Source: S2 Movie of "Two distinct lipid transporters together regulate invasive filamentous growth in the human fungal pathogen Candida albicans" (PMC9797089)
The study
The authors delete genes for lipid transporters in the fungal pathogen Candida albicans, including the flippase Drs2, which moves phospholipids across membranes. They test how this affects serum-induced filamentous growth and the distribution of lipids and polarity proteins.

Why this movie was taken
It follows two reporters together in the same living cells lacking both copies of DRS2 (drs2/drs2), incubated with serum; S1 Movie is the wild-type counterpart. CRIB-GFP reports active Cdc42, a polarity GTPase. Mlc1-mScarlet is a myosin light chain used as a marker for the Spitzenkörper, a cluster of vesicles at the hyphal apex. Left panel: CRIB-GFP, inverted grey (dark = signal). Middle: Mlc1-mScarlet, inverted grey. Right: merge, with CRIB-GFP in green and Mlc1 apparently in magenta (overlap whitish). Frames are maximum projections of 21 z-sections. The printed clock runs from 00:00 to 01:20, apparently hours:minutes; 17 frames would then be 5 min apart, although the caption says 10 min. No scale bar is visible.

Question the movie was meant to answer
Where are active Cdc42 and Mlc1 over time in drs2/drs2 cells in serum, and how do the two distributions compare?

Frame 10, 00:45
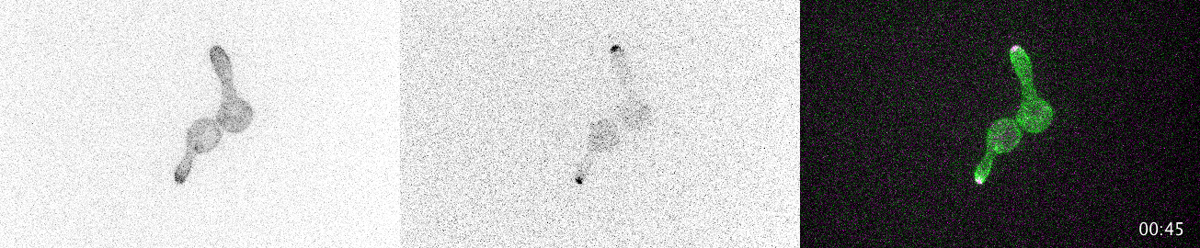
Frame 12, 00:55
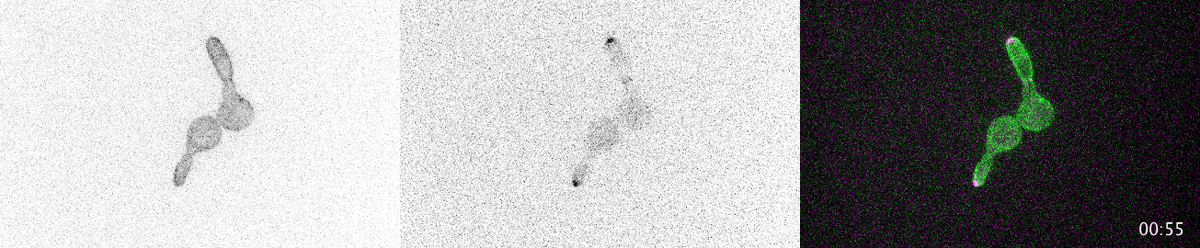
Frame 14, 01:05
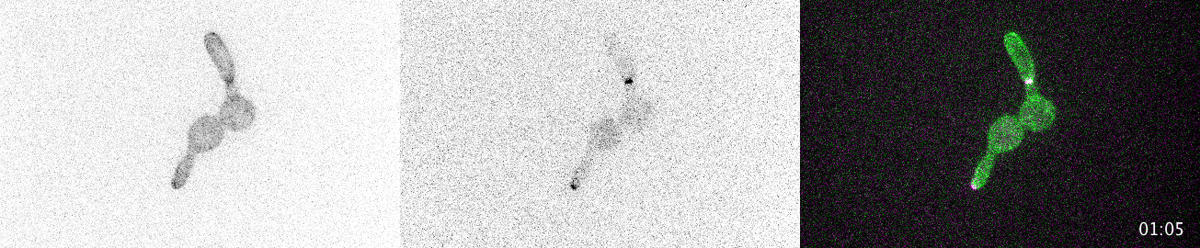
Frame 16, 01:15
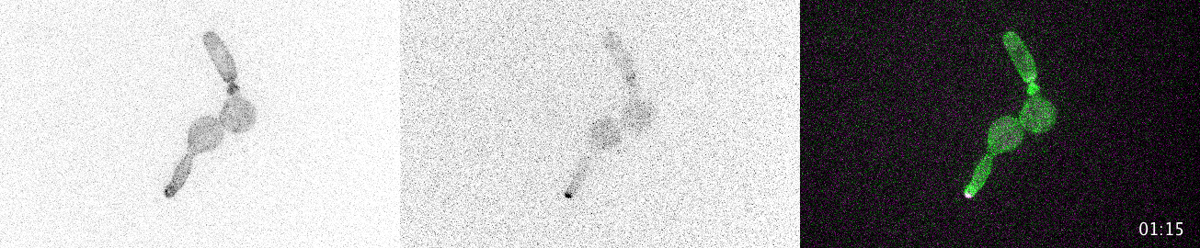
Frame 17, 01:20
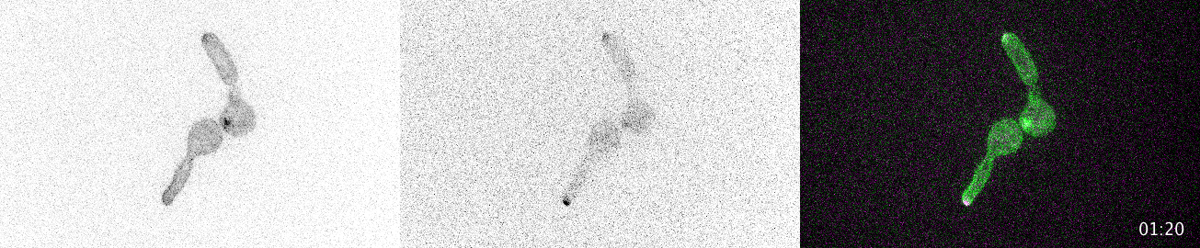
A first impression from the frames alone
The older tip gives up nearly all focused Mlc1 to the division site and stops growing, then regains a weak focus. Seen: Mlc1 is apical at frame 12 with a faint neck signal, almost entirely at the neck by frame 13, absent as a focus from the tip through frame 16, and weakly apical again at frame 17. Extension nearly stops in between. Established: C. albicans hyphae normally keep a Spitzenkörper and grow through cytokinesis, whereas yeast and pseudohyphal forms redirect secretion to division. Inference: the mutant may have lost the ability to sustain tip and septal sites together, either through a switch to pseudohyphal behaviour or through competition for a limited Mlc1 or Cdc42 pool at a weakened tip.

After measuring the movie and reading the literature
Mutant filament tip empties while it divides
In one Candida cell lacking the lipid transporter Drs2, a myosin marker leaves the already slowing filament tip as the cell divides and may weakly return in the last frame, whereas two normal filaments keep the marker at the tip and go on growing.

Untested first: the cause. There is one drs2 movie with one dividing tip, and nothing here manipulates Mlc1, the ring or the hyphal programme.

The observation holds. In the older drs2/drs2 germ tube the Mlc1 focus at the tip is strong through frame 12, halves at frame 13 and is no brighter than the shaft in frames 14 to 16, while a spot appears at the neck and then fades. In frame 17 an apical focus returns at about twice the brightest point on the shaft. The neighbouring, non-dividing tube keeps a steady focus and continues to grow, so bleaching, focus or display scaling cannot explain the loss. Extension slows to about 1 to 1.5 pixels per frame rather than strictly stopping.

The tip was failing before the ring appeared: it had slowed from 5.8 to 3 pixels per frame, widened, and lost its contrast in active Cdc42. Loss at ring formation is seen in 2 of 2 dividing drs2 tips, this one and the cell in Fig 4E. A tip focus is kept in 3 of 3 wild-type filaments, two in S1 Movie and one in Fig 4E. But one of the two S1 tips dims by about 40% as its ring grows, and that ring is unfinished at the end; both S1 tips also slow. The mutant may exaggerate something normal.

My best reading is a weakened polarity site that does not retain Mlc1 when the ring recruits it. Sharing of a limited pool is a live contributor: combined tip and neck signal is similar before and after the move (8514 and 8759), contrary to my first, thresholded test. It is higher at frame 13 and lower by frame 16, so transfer is not proved. A pseudohyphal switch also remains possible: several hypha-specific genes are induced less than in wild type, though still strongly, with UME6 equal.

The core is already in the source paper: the Spitzenkörper is not maintained at the tip after division, Cdc42 depolarises first, and growth arrests or becomes pseudohyphal, with Fig 4E showing the same loss and Fig 4B-C quantifying shape and speed. Figs 3, 12, 13, S1 and S2 add no division series. I found no mention of the late weak return, or of the Cdc42/Mlc1 focus that appears in the mother in the same frame. These rest on one cell and one final frame, without resumed growth, so they are a lead only. The finding is real but largely reported, and interest is low.

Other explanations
1. Limited Mlc1 pool shared by tip and ring (about 50% as a contributor; compatible with the main reading, so figures do not add to 100). For: tip plus neck Mlc1 is 8514 before and 8759 after transfer (f12, f14), and 1 of 2 wild-type tips dims as its ring grows. Against: f13 total is higher (12615), and total falls to 4313 at f16 without immediate tip recovery. My earlier thresholded sums seemed to refute conservation; the unthresholded test reverses that. Display-scaled data from one cell cannot prove transfer. 
2. Switch to pseudohyphal behaviour (about 40%, overlapping). For: the paper says 'growth arrest and/or pseudohyphal growth'; widened apical compartment; Fig 3C shows HGC1, ECE1, HWP1, ALS3 and SAP6 induced less than in wild type (HGC1 by eye about 100- v 400-fold). Against: all are still strongly induced and UME6 is equal. This population measurement does not test the imaged cell. 
3. Tip loss from declining polarity, independent of division (about 15%). For: decline starts before the ring. Against: Mlc1 was still 188 at f12 and gone by f14 as the ring formed. 
4. Focus, bleaching or scaling artefact (<5%): younger tip constant in the same frames.

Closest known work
PMC9797089 (source; text passages and the figures listed opened) is nearest. Same genotype (separate strains: PY6389 in the movie, PY5218 in Fig 4E), same Mlc1 marker, tip loss at division, earlier Cdc42 depolarisation, slow and wide filaments. Left as new: only the weak return at f17, the simultaneous mother focus, and the tip/neck sums, all from one cell. 
PMC8546852 (passages opened): Mlc1 is a Spitzenkörper component and its loss affects hyphae and cytokinesis; passages read do not show tip emptying in drs2. 
PMC6530606 (review, passages opened): Spitzenkörper organisation, nothing on this event in those passages. 
Crampin et al. 2005, J Cell Sci: seen only as a reference; searched for and not available, not opened. Other search hits were read only as title and opening.

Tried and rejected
Artefacts rejected: repeated frames, bleaching, focus, scaling. First neck box misplaced and replaced. Thresholded pool sums (tip 2740 at f12, neck 4537 at f14) suggested non-conservation; withdrawn after shaft-subtracted sums. Neck sums before f9 in a check are invalid because the search region overlaps the mother or tip. Wild-type f1-2 left-tip values discarded (tube points at the viewer). Needed but not possible: more drs2 cells, longer recording, exocyst or septin marker in the same cell, blocked ring, extra Mlc1.

